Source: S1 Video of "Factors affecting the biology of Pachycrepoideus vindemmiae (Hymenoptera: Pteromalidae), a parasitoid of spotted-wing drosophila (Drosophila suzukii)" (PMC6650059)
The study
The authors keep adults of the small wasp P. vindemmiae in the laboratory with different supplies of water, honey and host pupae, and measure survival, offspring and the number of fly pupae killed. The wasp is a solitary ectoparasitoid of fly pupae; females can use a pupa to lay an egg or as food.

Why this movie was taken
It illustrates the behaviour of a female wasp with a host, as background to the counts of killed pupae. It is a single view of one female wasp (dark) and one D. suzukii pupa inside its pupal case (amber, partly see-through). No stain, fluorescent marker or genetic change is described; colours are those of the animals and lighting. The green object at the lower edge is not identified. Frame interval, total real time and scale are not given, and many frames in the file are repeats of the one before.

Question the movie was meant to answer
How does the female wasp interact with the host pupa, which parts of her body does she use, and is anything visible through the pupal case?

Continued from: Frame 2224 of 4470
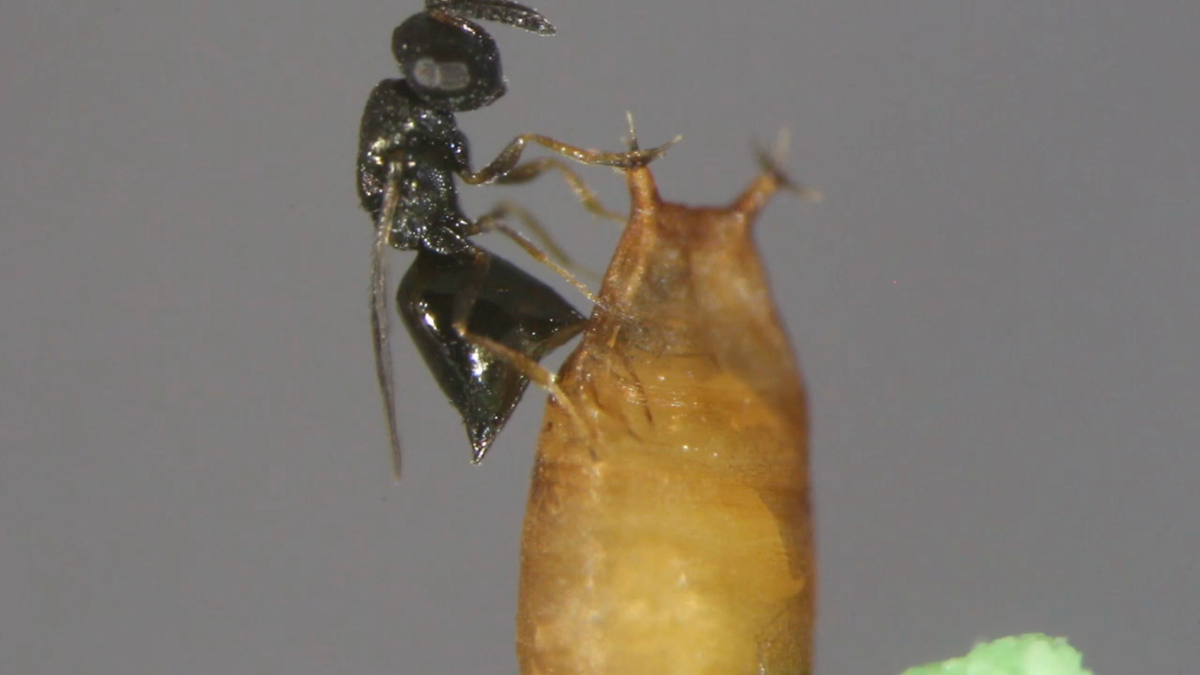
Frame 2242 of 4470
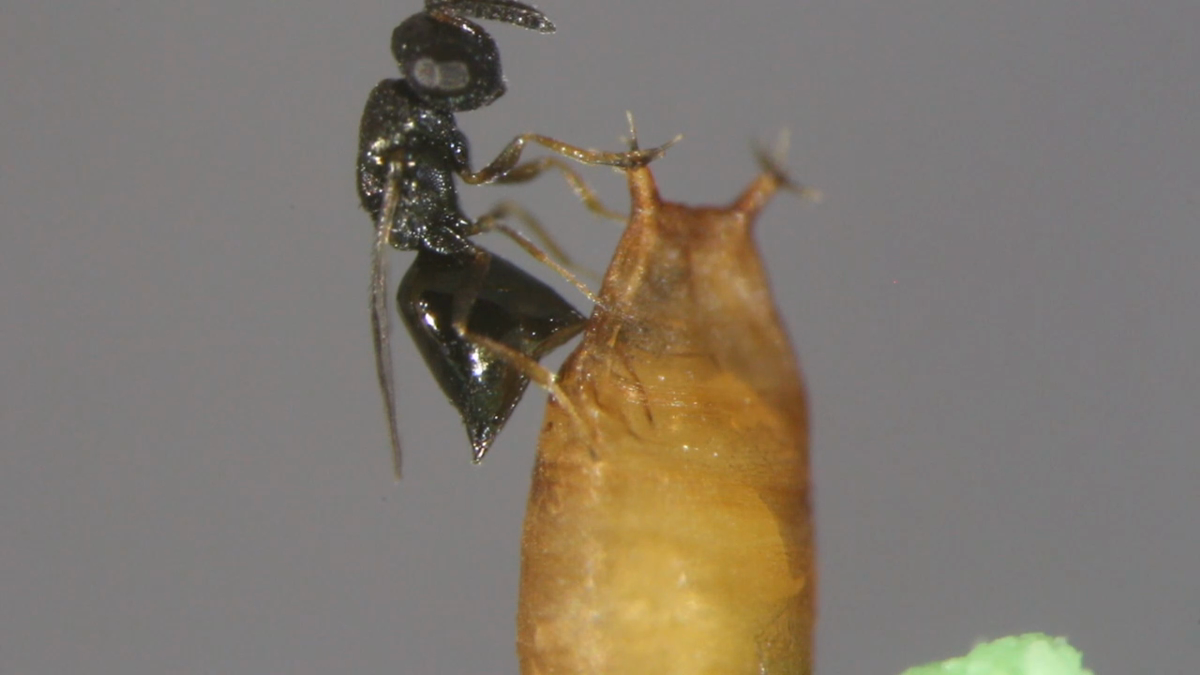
The wasp has settled back into her hold, with her ovipositor probably still inserted, and makes no measurable movement over this short interval. Her abdomen keeps the angle it reached in the last swing, neither springing back nor tilting further. The swing was therefore a lasting shift of posture rather than one beat of a drilling or pumping rhythm, and her abdominal muscles are probably now just maintaining the new position.

Her feet keep their grips on the spiracle and case, the cone stays at the same entry point, and the fine dark lines inside the case hold their place, so nothing indicates probing or withdrawal. The pupa does not visibly move, and no egg or leaking fluid appears. Sampling or venom release could continue unseen at the tip, but this pause favours neither laying nor feeding.

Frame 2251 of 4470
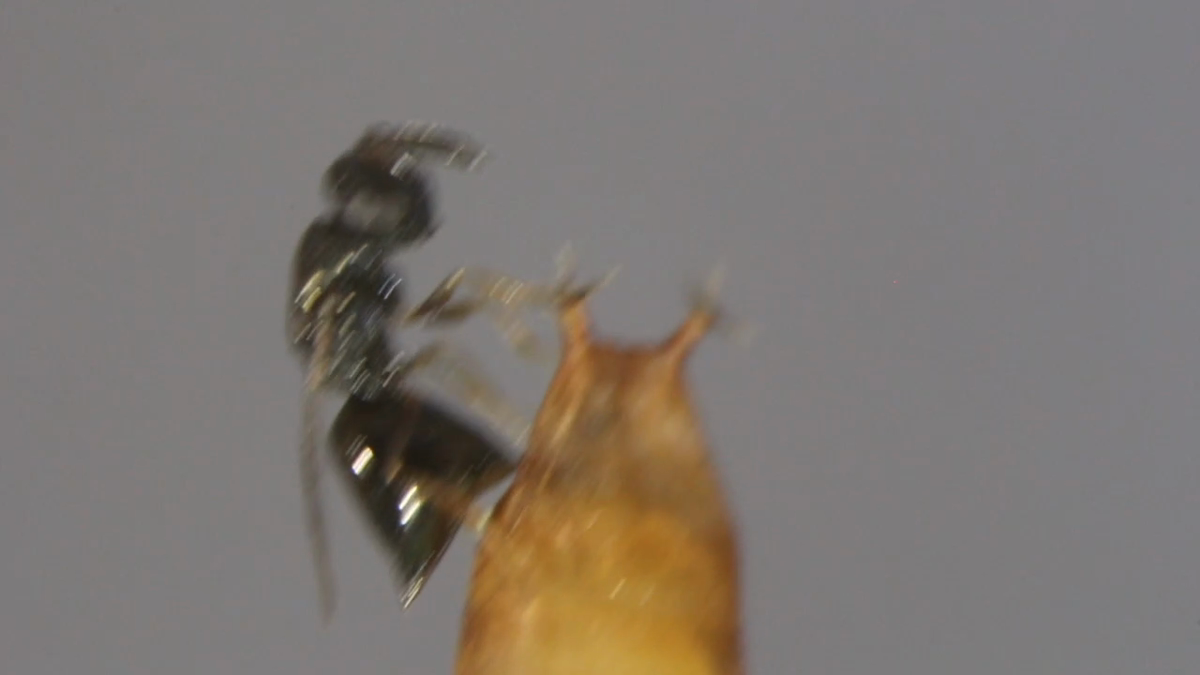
The wasp keeps her hold on the puparium, with her ovipositor probably still inserted, and no new behaviour is visible. She and the host are displaced together by the same amount and blurred in the same direction, so the specimen or the camera was moved; she did not jump, pull away or drag the pupa. Relative to the host, her feet still reach the same spiracle and case, the abdominal cone still meets the wall at the same point, her abdomen keeps its angle, and her antenna remains raised.

If the specimen itself was shifted, her unbroken grip would fit a female firmly anchored by her legs and probably by the inserted shaft, but a camera movement would not have tested that. The blur hides the fine dark lines inside the case, so their absence here is not evidence of withdrawal. Nothing new bears on laying or feeding.

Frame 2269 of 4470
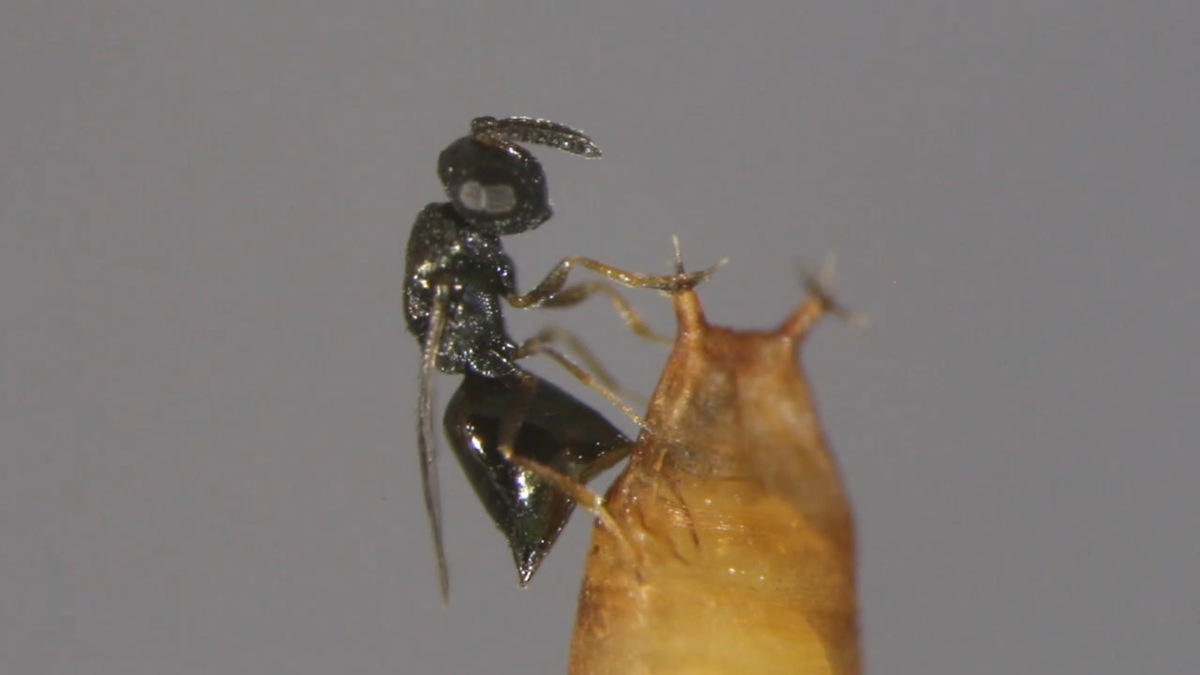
The wasp comes through the disturbance without letting go, and her ovipositor is still inserted. She and the puparium are displaced together again, in more than one step, yet in the sharp views her feet keep their holds on the spiracle and case, the abdominal cone meets the wall at the same point, and her abdomen keeps its angle. Her antenna stays raised, and she shows no startle, stepping or renewed drilling.

The fine dark lines below the entry point are visible again now that the blur has cleared, so their disappearance was not withdrawal. The longer one, the shaft, returns with the same length and direction as before, so it stayed parked through the jolt.

If the specimen itself was moved, her steadiness suggests a firm leg grip, perhaps helped by the shaft; the plain background cannot rule out camera movement. No egg, fluid or pupal response appears, leaving laying and feeding unresolved.

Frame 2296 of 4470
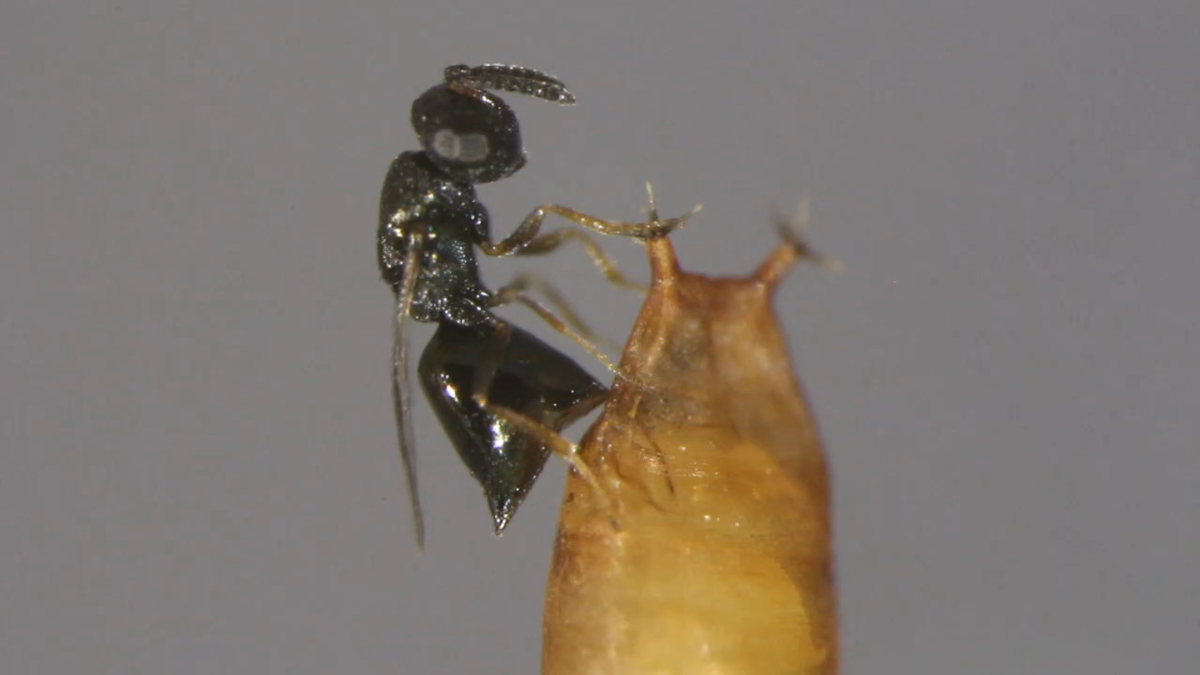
The wasp did not visibly change her behaviour: she keeps the same hold, with her ovipositor probably still inserted, while she and the puparium are displaced together again and then settle. Relative to the host, her feet still reach the same spiracle and case, the abdominal cone still meets the wall at the same entry point, and her abdomen keeps the angle it reached in its last swing. Her muscles therefore seem to be only maintaining the posture, and she neither steps nor lowers her antenna to re-examine the case.

The fine dark lines below the entry point blur briefly during the movement and return in nearly the same place, so there is no evidence of a probing stroke or withdrawal. The shift brings a little more of the yellow pupa into view, but it shows no movement, wound or egg. Sampling or venom release could continue unseen, so laying and feeding remain unresolved.

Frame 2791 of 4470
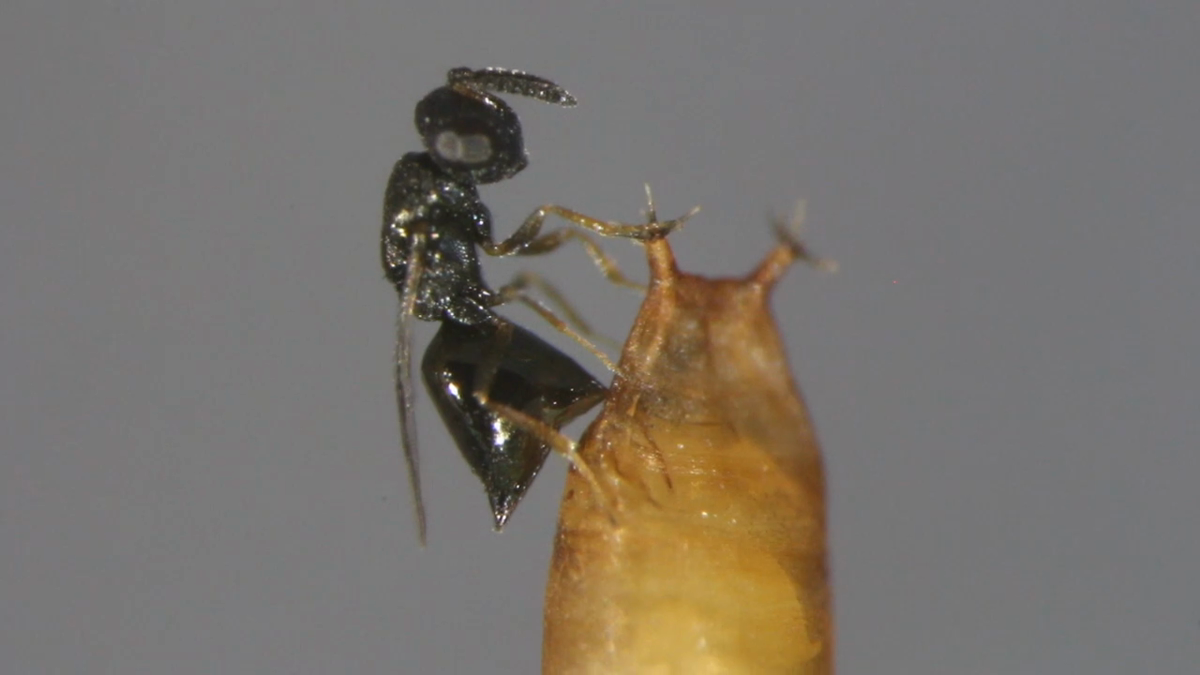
The wasp sustains her hold with her ovipositor still inserted, and this is her longest stretch so far with no visible adjustment. In earlier intervals of similar length her abdomen tilted further around the anchored cone and the shaft crept back; here the abdomen keeps the angle reached in its last swing and the inserted shaft keeps its length, so the muscles that probably reset the ovipositor base now seem only to maintain it. Her feet keep their places on the spiracle and case, the cone stays sealed at the entry point, and her antenna remains raised. Late on, wasp and puparium shrink slightly together, a change of magnification, not withdrawal.

The parked shaft now reaches about a fifth less far than when she first fell still, so the hold as a whole has been a slow retreat that came to rest. With no probing strokes visible, any sampling, venom release or egg passage would have to be hidden. No egg, fluid or pupal movement appears, so laying and feeding remain unresolved.

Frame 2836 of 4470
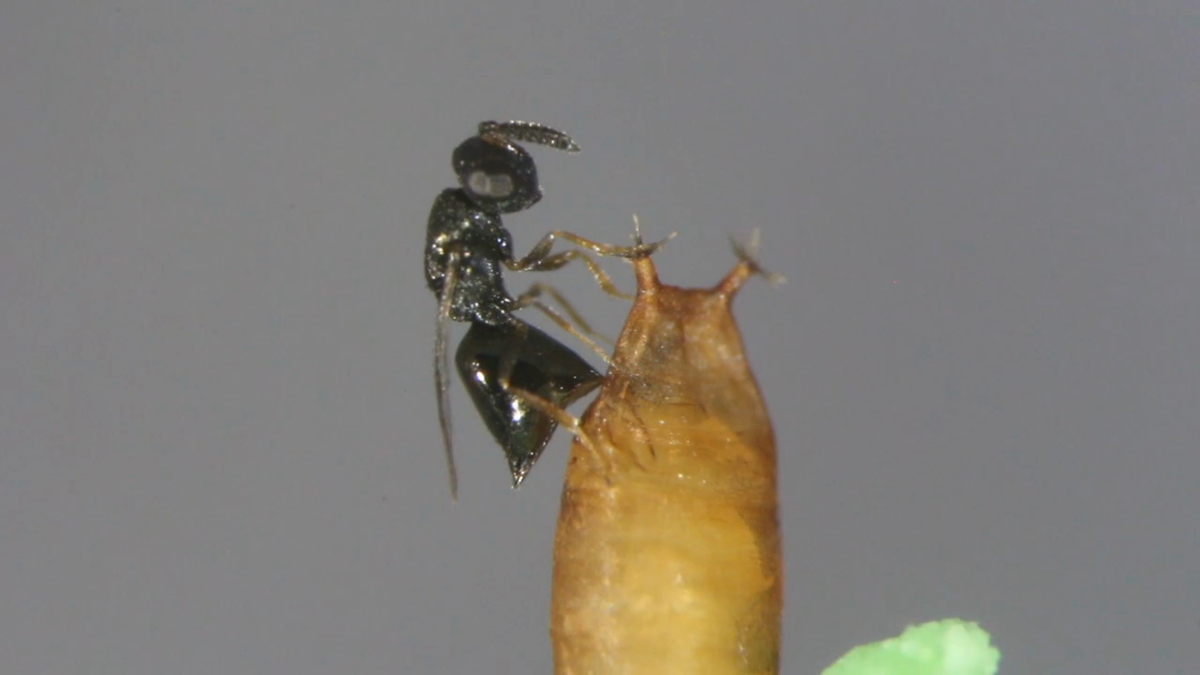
The wasp did not visibly change her behaviour: she keeps the same hold, with her ovipositor probably still inserted. She and the puparium shrink steadily together as the camera pulls out, so this is not a retreat from the host. Allowing for that, her feet keep their places on the spiracle and case, the abdominal cone still meets the wall at the same point, and her abdomen keeps its angle. Her muscles therefore still seem to be maintaining a posture rather than driving strokes.

The fine dark lines below the entry point shrink only in step with everything else, giving no sign of probing or withdrawal. The wider view exposes more of the yellow pupa behind its head end, and this newly visible part shows no movement, egg or leaking fluid. An egg or wound hidden by the case or on the far side cannot be excluded, so laying and feeding remain unresolved.

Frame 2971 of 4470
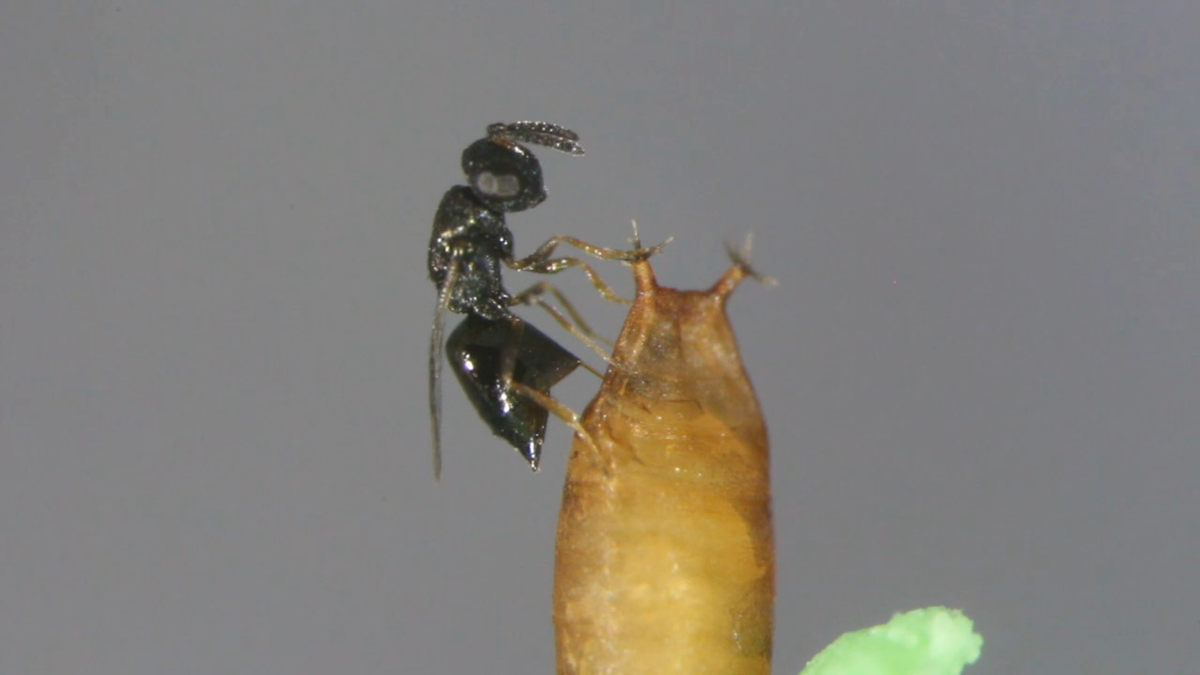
The wasp has begun pulling her ovipositor back out of the host, ending the long hold. The abdominal cone, pressed to the case at first, lifts away in small progressive steps from about a third of the way through the interval, exposing a thin amber shaft that still bridges to the same entry point. Her feet keep their grips while the rear tip of her abdomen swings toward the host, so her abdominal muscles are probably rotating the ovipositor base away from the wall.

As the gap opens, the shaft inside the case shortens by roughly 40% and pivots to a flatter angle, pointing more across the puparium than down along it. A dark stub remains inside at the end, so the withdrawal is only partial. Shortening inside as shaft appears outside confirms that this line is the inserted ovipositor, while the fixed crease beside it does not change.

She could still push back in from here. No egg, leaking fluid or pupal movement is visible, and withdrawal could follow laying, precede feeding or be part of renewed probing.

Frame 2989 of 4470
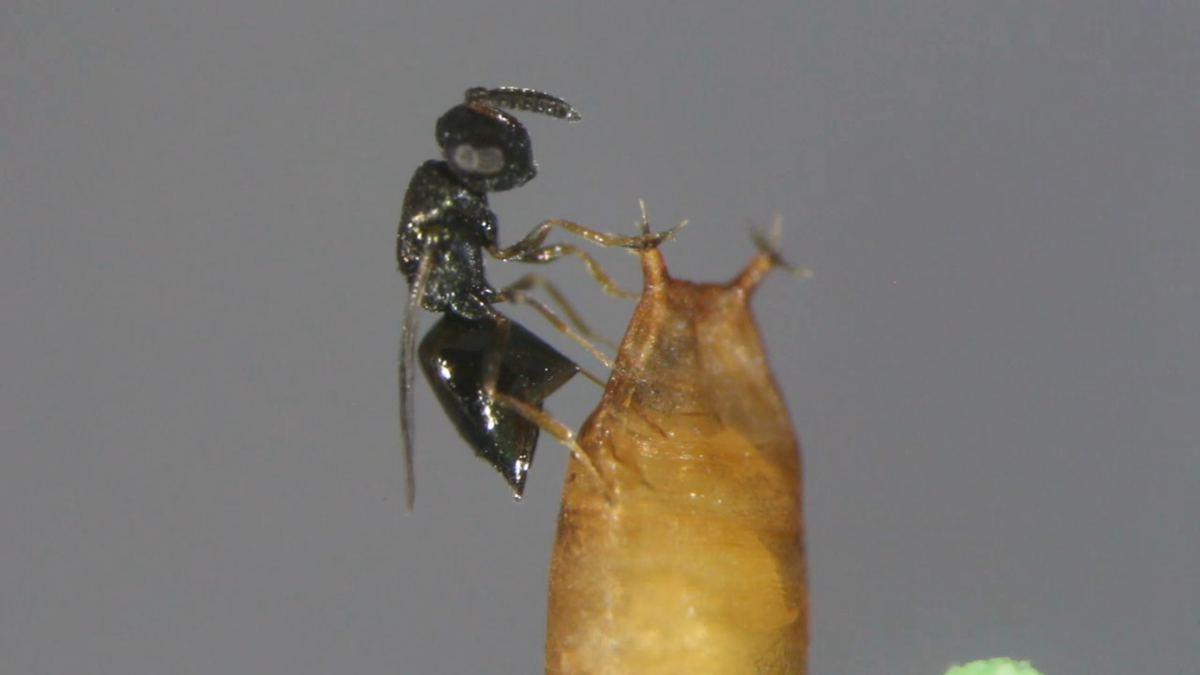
The wasp has almost paused part-way through pulling out her ovipositor, with the thin amber shaft still bridging from the abdominal cone to the same entry point. She and the puparium enlarge together by nearly a fifth as the camera zooms in. Allowing for that, the exposed part becomes slightly shorter and the dark stub inside the case slightly longer, so the outward pull has stopped and she may be starting to push back. Her feet keep their grips on the spiracle and case, the rear of her abdomen nearly holds its angle, and her antennae stay raised.

Her abdominal muscles are thus probably holding the ovipositor base close to its new, partly withdrawn position. The stub lies in line with the shaft outside, so it is the inserted tip, pointing across the puparium at a flatter angle than during the long hold; the other short marks are creases in the case.

A pause like this could precede full withdrawal or renewed probing. No egg, leaking fluid or pupal movement is visible, so laying and feeding remain unresolved.

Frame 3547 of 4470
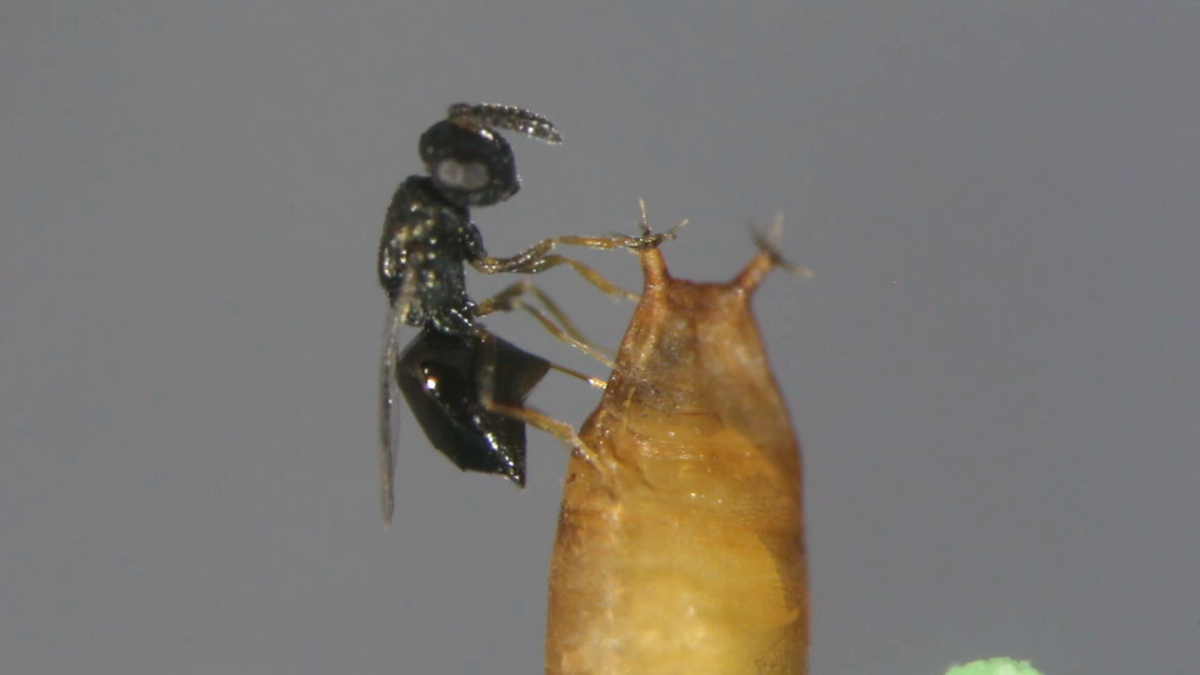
The wasp has pushed her ovipositor back in, probed deeply with it, and then withdrawn it further than before, so the earlier retraction was part of renewed probing rather than a final exit. The abdominal cone first closes onto the wall as the dark shaft lengthens inside the case. With the cone at or near the wall, she then makes several strokes: the shaft lengthens, draws back and lengthens again, bends at times and swings toward the far side, at its deepest reaching well past where it lay during the long hold. This resembles her first bout of stabbing and sweeping.

The cone then backs away, the line inside shortens, flattens and vanishes, and a longer shaft bridges to the same hole. During the withdrawal her feet keep their grips, but her forelegs straighten and her whole body leans back, so her legs probably add to what the abdominal muscles pull out.

A pale, shiny bit now sits on the shaft just outside the hole. It could be host fluid, an ovipositor secretion or only a glint. The related *Lariophagus* hardens such a secretion into a feeding tube linking host and surface (PMC10408236), but no tube is visible here. With no egg or drinking seen, her purpose remains open.

